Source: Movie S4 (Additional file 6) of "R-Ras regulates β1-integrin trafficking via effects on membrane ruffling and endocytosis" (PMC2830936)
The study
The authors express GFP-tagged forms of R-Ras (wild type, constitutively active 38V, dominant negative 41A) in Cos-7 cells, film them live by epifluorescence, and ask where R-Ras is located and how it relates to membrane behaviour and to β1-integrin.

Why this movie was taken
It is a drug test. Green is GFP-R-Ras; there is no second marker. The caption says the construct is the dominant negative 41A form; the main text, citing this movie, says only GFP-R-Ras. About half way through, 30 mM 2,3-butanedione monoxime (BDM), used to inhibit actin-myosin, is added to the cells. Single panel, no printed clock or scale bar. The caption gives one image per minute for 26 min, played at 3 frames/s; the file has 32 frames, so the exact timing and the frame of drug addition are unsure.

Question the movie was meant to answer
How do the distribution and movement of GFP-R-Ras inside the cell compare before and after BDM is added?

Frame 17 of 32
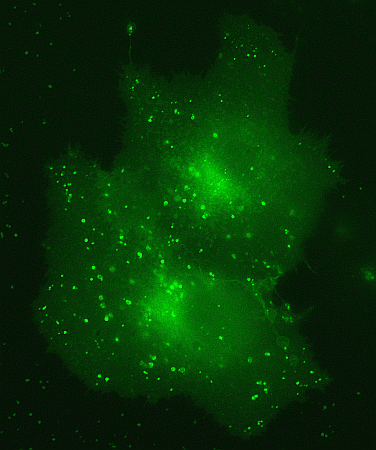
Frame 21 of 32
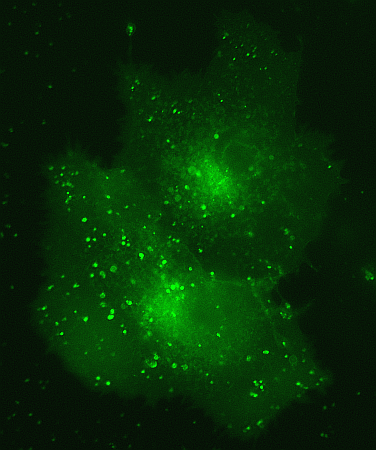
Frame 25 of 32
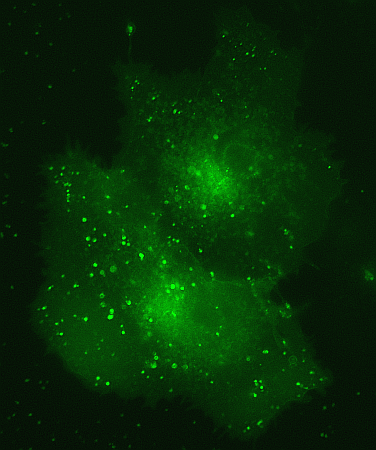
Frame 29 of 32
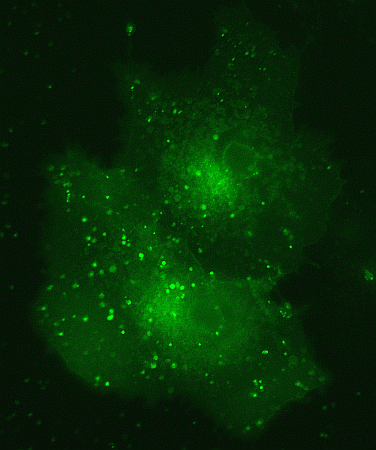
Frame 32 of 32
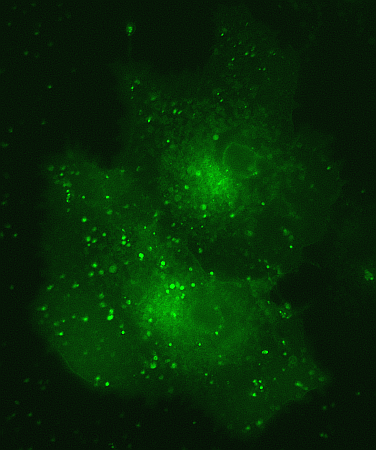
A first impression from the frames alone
Long-range vesicle movement and local jostling stop together in every region, for large and small vesicles alike. Seen in frames: vesicles regroup in every interval through frame 16, most can be followed in place from 17 to 18, about nine in ten stay put by 21, and arrangements are then kept to 32. The arrest includes vesicles beside the pools and those in thin corners, in both cells. Established knowledge: long-range vesicle transport mostly uses microtubule motors, which BDM is not expected to block directly, while myosin activity stirs the cytoplasm. Inference: loss of only actin-based transport should spare some directed runs, so so complete a stop suggests loss of ATP, a stiffer or gelled cytoplasm, or tethering to actin. The one-minute sampling could hide brief runs that return.

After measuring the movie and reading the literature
Vesicles all over two cells stop together
In one movie of two neighbouring cells, about 95% of vesicle spots stay in place from minute to minute after the drug BDM is added, against about a third to a half before, in every region measured; a small jiggle remains, the cause is untested, and the paper already says the drug arrests the vesicles.

What cannot be concluded comes first. This is one drug addition, one movie and two cells. There is no vehicle control, ATP measurement, tracer or microtubule marker, and frames are one minute apart. The cause is therefore untested. Nor is it shown that long-range transport was lost: before the drug most resolvable moves are under 5 pixels per minute, moves beyond 8 pixels are weak above chance, and a quarter to a third of spots are unaccounted for.

What is seen is strong. I asked how many GFP-R-Ras spots have a partner within 1.5 pixels in the next frame, after removing drift with debris outside the cells. Just before the stop, 37 of 95 spots do in the upper cell and 91 of 173 in the lower. One interval later it is 87 of 109 and 122 of 176; by frames 22-23, 123 of 134 and 163 of 172. Debris scores near 98% and chance is 3-7%. All six regions measured, from beside the bright pools to the thin corners, make most of the change by the same interval. Large spots found within 3 pixels go from 107 of 148 to 142 of 147, and after arrest no moves above 3 pixels are measurable over chance. A raised background at frame 16 and focus change at 17 probably mark the addition.

Several measurements narrow the claim. Motion was already falling before the drug, more in the lower cell. Many edge vesicles were already almost still. Large spots may stop about one frame later. A small jiggle persists, growing with time while debris does not. Five undrugged movies show no step, but they are imperfect controls and no second drug movie exists.

The paper states the arrest itself, in the text and in the movie caption, and says cytochalasin and latrunculin A do the same. Figures 2 and 6, which I opened, do not show it. Only the measurements above add to it.

The first reader argued that so complete a stop points away from actomyosin. I do not think it can tell. Blebbistatin alone in fibroblasts greatly reduces vesicle motion and makes directed runs rare. Yet BDM also inhibits respiration in heart cells, and HeLa endosomes keep moving fast under latrunculin. I put actomyosin loss at 45%, energy loss at 25% and physical or addition stress at 20%. The finding is real, but ordinary and already stated.

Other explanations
1. Energy loss/ATP fall (about 25%). For: about 10 mM BDM inhibited cardiomyocyte respiration at the electron transport chain, and 30 mM is three times that; ATP depletion lowers intracellular diffusion (abstracts). Against: high-glucose culture medium permits glycolysis (inference; imaging medium not known); the stop is mostly done in 2-3 frames; ATP not measured.
2. Stiffer or crowded cytoplasm, osmotic, temperature or other addition stress (about 20%). For: residual motion is confined; focus changes at frame 17; 30 mM solute added; no vehicle control. Against: no recovery to frame 32 argues against brief cooling; nothing else excludes it.
3. Tethering to actin (about 5%). For: a myosin-Vb tether is known (abstract). Against: actin depolymerisers reportedly arrest too.
4. Light damage as main cause (about 4%). For: slow pre-drug decline. Against: abrupt step; no such step in 5 undrugged movies.
5. Imaging artefact (about 1%): debris, repeat-frame and refocus checks are against it.

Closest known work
Nearest: PMC2830936 (source, opened): same movie, same arrest, stated not measured. Left as new: only the measured spread over regions and sizes, the two-to-three-frame course, the pre-drug decline and the residual jiggle. PMC6125338 (opened): fibroblast vesicles; blebbistatin cuts small-scale diffusivity and makes directed runs rare; the same joint loss, but a specific inhibitor, fast DIC, no R-Ras; cytochalasin D effect small. PMC3098849 (opened): EGF endosomes in HeLa; nocodazole nearly stops movement, latrunculin B leaves fast random motion, unlike the source's claim. PMC10346980 (opened): BDM, latrunculin B and cytochalasin D leave lipid droplets with residual wobble; similar outcome, pollen tube with actin-based transport. PMC4760411 (opened): BDM inhibits cardiomyocyte respiration; no vesicles. Not opened, abstracts only: PMC8508806, PMC7514293, PMC10209042 (myosin II or ATP and intracellular motion or mechanics), PMC2533098 (myosin-Vb tether).

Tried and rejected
Repeated-frame freeze: rejected. Refocus making spots look still: rejected, the 28-29 refocus lowers matching. False matches by crowding: chance only 3-10%, by group. Residual motion as collective drift or contraction: neighbour correlation 0.10-0.17 below 15 px, near 0 beyond 100 px; upper-cell radial mean for 20-28 is -0.159 +- 0.058 px, so a slight inward creep is not excluded. Size-dependent final arrest: large spots score lower on 1.5 px matching, but 142/147 are within 3 px and 25 tracked ones moved about as little as small ones (0.28 v 0.18 px2); a delay of about one frame remains possible. Long-range runs before the drug: sought by pair counting, not clearly resolved.

